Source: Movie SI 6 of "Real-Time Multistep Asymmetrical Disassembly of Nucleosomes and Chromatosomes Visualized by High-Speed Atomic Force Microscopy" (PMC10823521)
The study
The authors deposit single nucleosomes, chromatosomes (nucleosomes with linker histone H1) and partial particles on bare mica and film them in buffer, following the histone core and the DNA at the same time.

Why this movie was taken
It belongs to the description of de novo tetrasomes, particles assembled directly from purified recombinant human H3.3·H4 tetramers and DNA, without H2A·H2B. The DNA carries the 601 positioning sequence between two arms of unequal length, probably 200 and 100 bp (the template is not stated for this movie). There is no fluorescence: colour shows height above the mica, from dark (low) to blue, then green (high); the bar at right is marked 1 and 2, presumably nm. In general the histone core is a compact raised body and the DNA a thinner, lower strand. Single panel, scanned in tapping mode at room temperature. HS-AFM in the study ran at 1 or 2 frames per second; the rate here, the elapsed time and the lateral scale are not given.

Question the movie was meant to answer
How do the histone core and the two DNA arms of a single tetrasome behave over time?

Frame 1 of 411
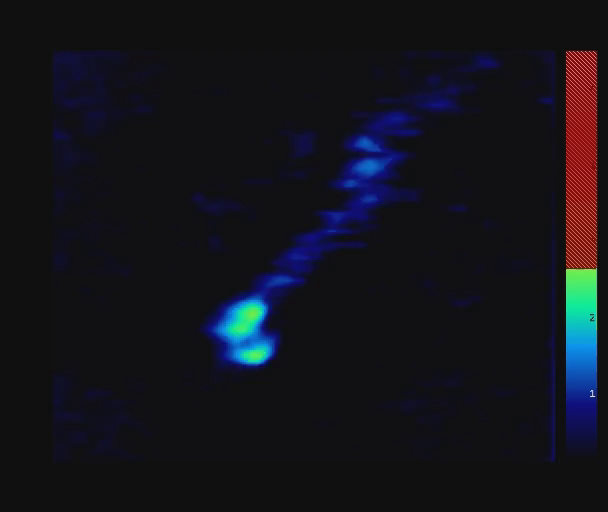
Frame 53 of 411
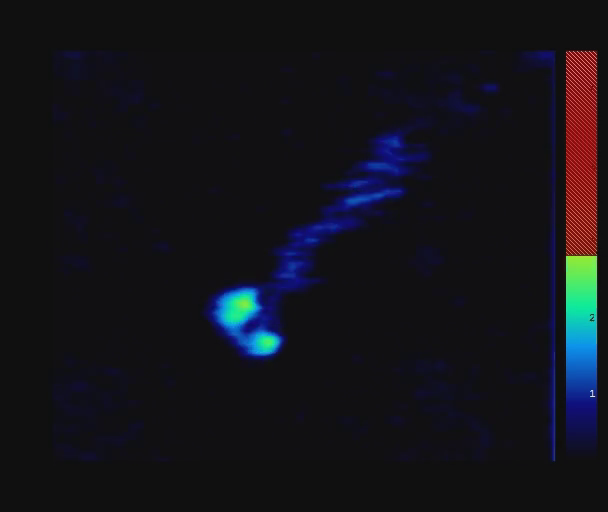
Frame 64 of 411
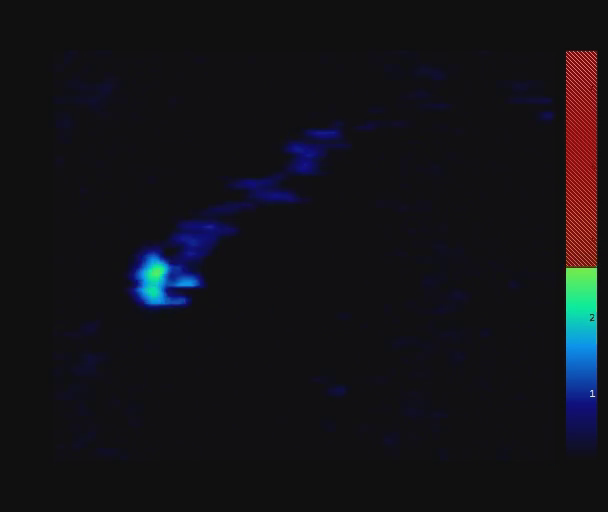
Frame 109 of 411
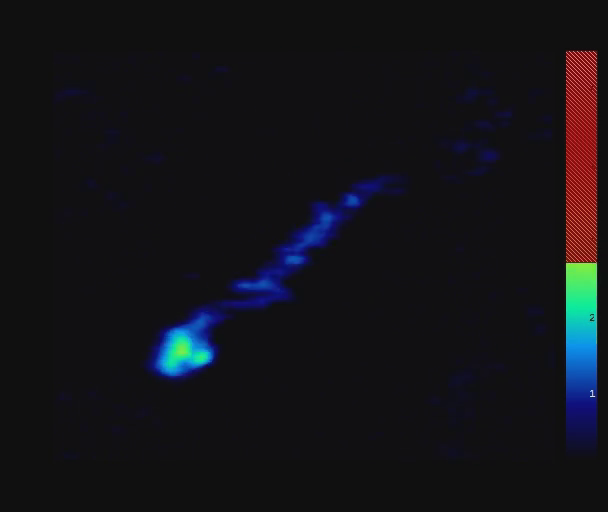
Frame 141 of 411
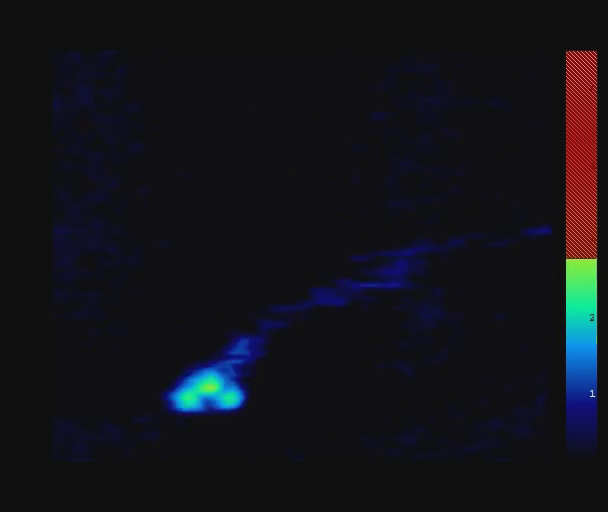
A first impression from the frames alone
The core of one tetrasome repeatedly splits into two histone-height bodies joined only by DNA-height strands, then recloses. Seen: the core cycles between compact two- or three-peaked forms (frames 106, 141, 193, 234, 258) and wide-open forms (12, 118, 129, 200, 223, 242, 246). Both lobes stay near or above 2 nm. At its thinnest the link is about 1 nm, like the free arm, and one opening lasts about 20 frames. Established: other work proposes that H3-H4 dimers rotate at the H3-H3 interface, which would normally keep the protein continuous. Inference: the tetramer interface may open fully while DNA tethers the two dimers, so that the tetramer can re-form in place. The small lobe could instead be folded short-arm DNA or a second histone unit. If it is a dimer, a tetrasome can survive reversible splitting of its tetramer.

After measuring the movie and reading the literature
A two-part histone particle opens and recloses
In one film of one histone-DNA particle, the core repeatedly opened into two tall bodies joined by a thin link and closed again, then stayed single, but the film cannot tell whether a four-histone core was splitting or whether the particle carried extra histones.

The identity of the two bodies cannot be tested with these files: there is no label, no crosslinked tetramer, no purified octasome film and no lateral scale. What can be tested is whether the opening is real.

It is, in one particle. A tetrasome should be one small histone body, two H3-H4 dimers joined together, on a bend of DNA. I converted colour to height and followed the two highest peaks and the saddle between them. In 61 of 411 frames the smaller peak stands more than 1 nm above the saddle. The bodies are then about 2.4 and 2.6 nm high and the link about 1.2 nm, reaching arm height, about 1 nm or less, only at its thinnest. Two strands cross the gap in 17 of 60 open frames. The core opens and recloses several times; one opening spans frames 113-133. Bodies also lie side by side in the same scan lines, so this is not double imaging.

The end is new to the first reader's account: two bodies show in 138 of 274 frames up to 274 and in 0 of 137 afterwards. Volume falls to 0.61-0.67 of its earlier median, but to only 0.76-0.98 of that in frames 65-112, when two peaks were visible. A unit may have left, or changed shape.

Two readings compete. A tetramer may split into dimers held by DNA, or the particle may have begun with two histone units, such as the octasome-like particles seen in the assembly gel, whose discs open like a clamshell in cryo-EM. The volume ratio resembles tetrasome to nucleosome (0.59) more than the loss of a dimer in the other tetrasome film (0.35), but that film also passes through 0.63 without opening. Absolute size does not decide: 1.0 to 2.5 times the other tetrasome, depending on scale and threshold. Purification left few octasome-like particles, 2% against 52%, and the lobes are mostly unequal. I put two units at about 35%, tetramer splitting at 20-25% and one extra bound dimer at 20%.

The other tetrasome film shows no opening (0 of 169 frames). The hexasome film has two bodies of similar height in 37 of 89 frames, without reclosing, so the form is not unique. The paper uses this film only for closed DNA arms. An unopened 2018 paper on octasomes by the same method, cited there, may already show such motion.

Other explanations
A. One tetramer splits into two dimers tethered by DNA (first reader), about 25%. For: both lobes 2.2-2.6 nm; the hexasome film shows two bodies of similar height and saddle when the paper assigns only tetrasome/disome histones; a scale 1.5 times that of SI 5 would give tetrasome size before 275 (1.0-1.1 times). Against: 0/169 frames in SI 5; after/before volume 0.61-0.67, unlike the 0.35 of SI 5; a splitting tetramer need not become permanently single. B. One tetrasome with an extra bound dimer or other protein, about 20%. For: unequal lobes (mostly), modest volume loss, a two-strand gap in 17/60 open frames. Against: equal lobes in frames 1-12. C. Small lobe is folded or crossed DNA, about 12%. For: zipped arms. Against: 2.4 nm, about three times the arm, kept over about 270 frames. D. Scan artefact in the appearance, <5%. Against: side-by-side lobes in the same scan lines (frames 59-62), a 21-frame stable opening. Tip force as a cause of opening, or a conformational change (unlike lost mass) at 275, is untested.

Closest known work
PMC9659345 (opened): nearest. H3-H4 octasome cryo-EM, two tetramer discs with closed, intermediate and open clamshell forms (1.7 and 7.7 angstrom wider). Same: two-unit H3-H4 particle that opens. Different: static classes, no thin link, no reclosing in one molecule. Left as possibly new: repeated wide opening and reclosing of one H3-H4-only particle in time. PMC10823521 (opened, source): dimer ejection and rebinding in a hexasome film; not this particle. PMC12705856 (opened, passages): flexible CENP-A/H4 and H3/H4 octasomes. PMC4623960 (abstract only): H3.3 tetrasomes flip handedness. PMC3675017 (abstract only): H3.3 tetramers split in cells. Zou 2018, Direct Observation of H3-H4 Octasome by High-Speed AFM, is cited by the source but was not found in the search or opened and may already show this.

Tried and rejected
My first argument that the core is 1.9 times a tetrasome is withdrawn as evidence: 1.0-2.5 times across plausible scales and thresholds. Blur made no difference. Absolute nm3 rejected: no scale for this movie. Repeated frames: none in main; SI 4 and SI 5 reduced to 89 and 169 unique. A 96 px separation near frame 19 is a detection error. The measure finds 0 in SI 5 but does find main (138/411) and SI 4 (37/89), so the zero counts.

